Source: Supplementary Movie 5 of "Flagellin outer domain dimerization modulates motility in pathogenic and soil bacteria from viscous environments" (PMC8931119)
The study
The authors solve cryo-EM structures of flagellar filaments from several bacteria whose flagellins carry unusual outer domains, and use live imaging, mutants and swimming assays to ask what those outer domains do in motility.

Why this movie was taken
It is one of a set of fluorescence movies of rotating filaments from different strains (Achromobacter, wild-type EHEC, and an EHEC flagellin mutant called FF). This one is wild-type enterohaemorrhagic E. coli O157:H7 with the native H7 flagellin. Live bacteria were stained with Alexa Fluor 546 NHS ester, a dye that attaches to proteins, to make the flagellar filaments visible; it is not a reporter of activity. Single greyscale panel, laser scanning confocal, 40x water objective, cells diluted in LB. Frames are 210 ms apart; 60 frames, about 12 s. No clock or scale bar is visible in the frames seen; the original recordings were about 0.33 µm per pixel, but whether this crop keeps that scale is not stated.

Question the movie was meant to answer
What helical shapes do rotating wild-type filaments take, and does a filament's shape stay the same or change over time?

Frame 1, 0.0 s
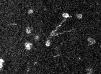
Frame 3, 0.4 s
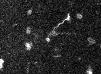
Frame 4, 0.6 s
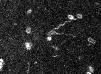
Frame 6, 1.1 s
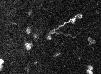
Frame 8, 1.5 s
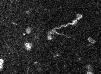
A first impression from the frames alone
Crest spacing barely depends on orientation, so the long filament may be turning slowly or be stalled. Seen: the filament sweeps through more than half a turn of orientation, from up and away (0.0 s) through horizontal (2.1 s) and downward (6.3 s) to horizontal the other way (12.0 s), yet crest spacing stays much the same and it almost always shows as one crisp wave. Established: a slow line scan records a spinning helix with a stretched or compressed wavelength when the helix lies along the slow axis, with little effect when it lies along the fast axis, and the error changes sign when the filament points the opposite way. Inference: at swimming-like rotation rates and an ordinary 210 ms galvo scan, this distortion should be large. Its apparent absence suggests slow rotation, a stalled motor or a damaged motor, although the movie is described as showing rotating filaments. A 'stable' shape under low torque is a weaker test of the outer domains. Tip flips between frames still allow slow rotation. The missing scan direction, line time and crop scale prevent a firm upper limit.

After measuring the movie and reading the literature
Slow-turning flagellum looks stable; fast one looks changeable
In these row-by-row scanned movies, one fast-spinning mutant filament looks squeezed or stretched according to which way it points, while the one wild-type filament followed hardly changes, which suggests it was turning more slowly at that time rather than resisting shape change.

What could not be tested comes first: line time and scan direction are not in the files, no motor-stopped or fast-camera control exists, and each condition rests on one filament. The evidence that the wild-type filament's spacing changes at all fails when frames 1-10 are left out.

A laser scanning microscope paints an image row by row. A spinning helix carries a wave along its axis, so it is recorded squeezed when pointing one way along the slow axis and stretched when pointing the other. The first reader saw no such change in Movie 5 and suspected slow or stalled rotation.

I fitted a wave to the wild-type filament in 59 of 60 frames. Spacing is nearly constant: about 6.5 px up, 7.25 sideways, 7.75 down. The effect is 0.010-0.014 turns per scan line, with an interval reaching zero and an upper limit near 0.02. Simulated filaments were recovered correctly at zero, slow and fast spin.

The control is one FF filament in Movie 6. In all 34 frames from 27 to 60, over 2.2 turns, apparent spacing follows the scanning equation, from 6.75 px up to about 14 px down (r=0.97, 0.0446 turns per line). So the distortion is real on this microscope. If line times were equal, as Methods imply, the wild-type filament turned at least about twice, probably three to four times, more slowly. A complete stall is disfavoured, not excluded: phase steps look scrambled (R=0.19, simulated stall 0.64), but some phase preference remains.

Slowness is not shown to be a wild-type property. In 17 of 17 sampled earlier frames of Movie 6 the FF left filament also lacked the late distortion. Cause and torque are untested.

The paper cites Movie 5 for stability and Movie 6 for frequent polymorphisms. For Movie 6 frames 27-60, one unchanging spinning helix explains the changes. Elsewhere in that movie another filament really coils or bends. By eye, Supplementary Fig. 12a and b, captioned wild type, match Movie 6 frames 38 and 35; raw files must decide. The two corrected pitches still differ (ratio 0.78), so a real waveform difference may stand. Fig. 7b counts, K-12 data, tumbling and structures are untouched.

Nearest opened paper: PMC7522084, which measured about 100-115 Hz with a fast camera. Rolling-shutter distortion is a known principle; I found no report of it for bacterial filament pitch. The deciding test is angle against pitch in the raw files with line times, or a fast camera with and without a stopped motor.

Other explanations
1. Stalled motor in Movie 5: 15%. For: slope 0.002 without frames 1-10; some phase preference (absolute R=0.31). Against: phase step R=0.19 vs 0.64 for simulated stall; up/down difference. Flexing, rocking or larger click errors than simulated (0.7 px) could also scramble phase.
2. Fast spin missed by the method: 5%. Simulation and Movie 6 speak against.
3. Different line time or scan setting between movies: 15%. Methods give 256 x 256, 210 ms for both strains; raw metadata not seen.
4. Movie 6 frames 27-60 are real polymorphic switching: under 5%. Against: locked to image direction for 2.2 turns, opposite sign up and down. Elsewhere in Movie 6 real change is likely: the right-hand filament coils or bends in frames 14-15 and 24-26.
5. Pixel anisotropy or tilt: under 5%; these give an even term, about zero in Movie 6.

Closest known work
Nearest opened: PMC7522084, E. coli K-12 filaments at 400 frames/s, 115 +/- 28 Hz in W3110 and about 98-107 Hz in ATCC10798. Same: rate and waveform of labelled filaments. Differs: fast camera, other flagellin, no raster artefact, swimming cells.
PMC8931119 (source, opened): same movies, stability read as a property of the outer domains.
PMC13289718 (abstract only): rolling-shutter distortion in point- and line-scanning instruments; same principle, no flagella in the abstract.
PMC5680276 (listing only): sperm flagellar waveform, no raster effect in the abstract.
Left as new: use of angle-dependent pitch in these published movies as a rotation readout, and its bearing on Movies 5 and 6. 7 searches found no such report; work outside open PMC is not covered.

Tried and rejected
Applying the late Movie 6 spin rate to the left filament in frames 5-25 failed: mean residual -0.026 cycles/px, r=0.29; speed was lower or the filament differs. Nonzero slope in Movie 5 as proof of spin: not kept, it vanishes without frames 1-10. Crispness as evidence of slow spin: rejected, each row crosses the filament in a small part of a turn and Movie 6 is also crisp. Anisotropy: negligible in Movie 6. Movie 4 (Achromobacter): inspected, not fitted, narrow angles and filament leaves the crop. Waveform labels in Movie 1 and tumbles in Movies 2-3: not tested against angle. The second, dim filament in Movie 5 was not fitted.

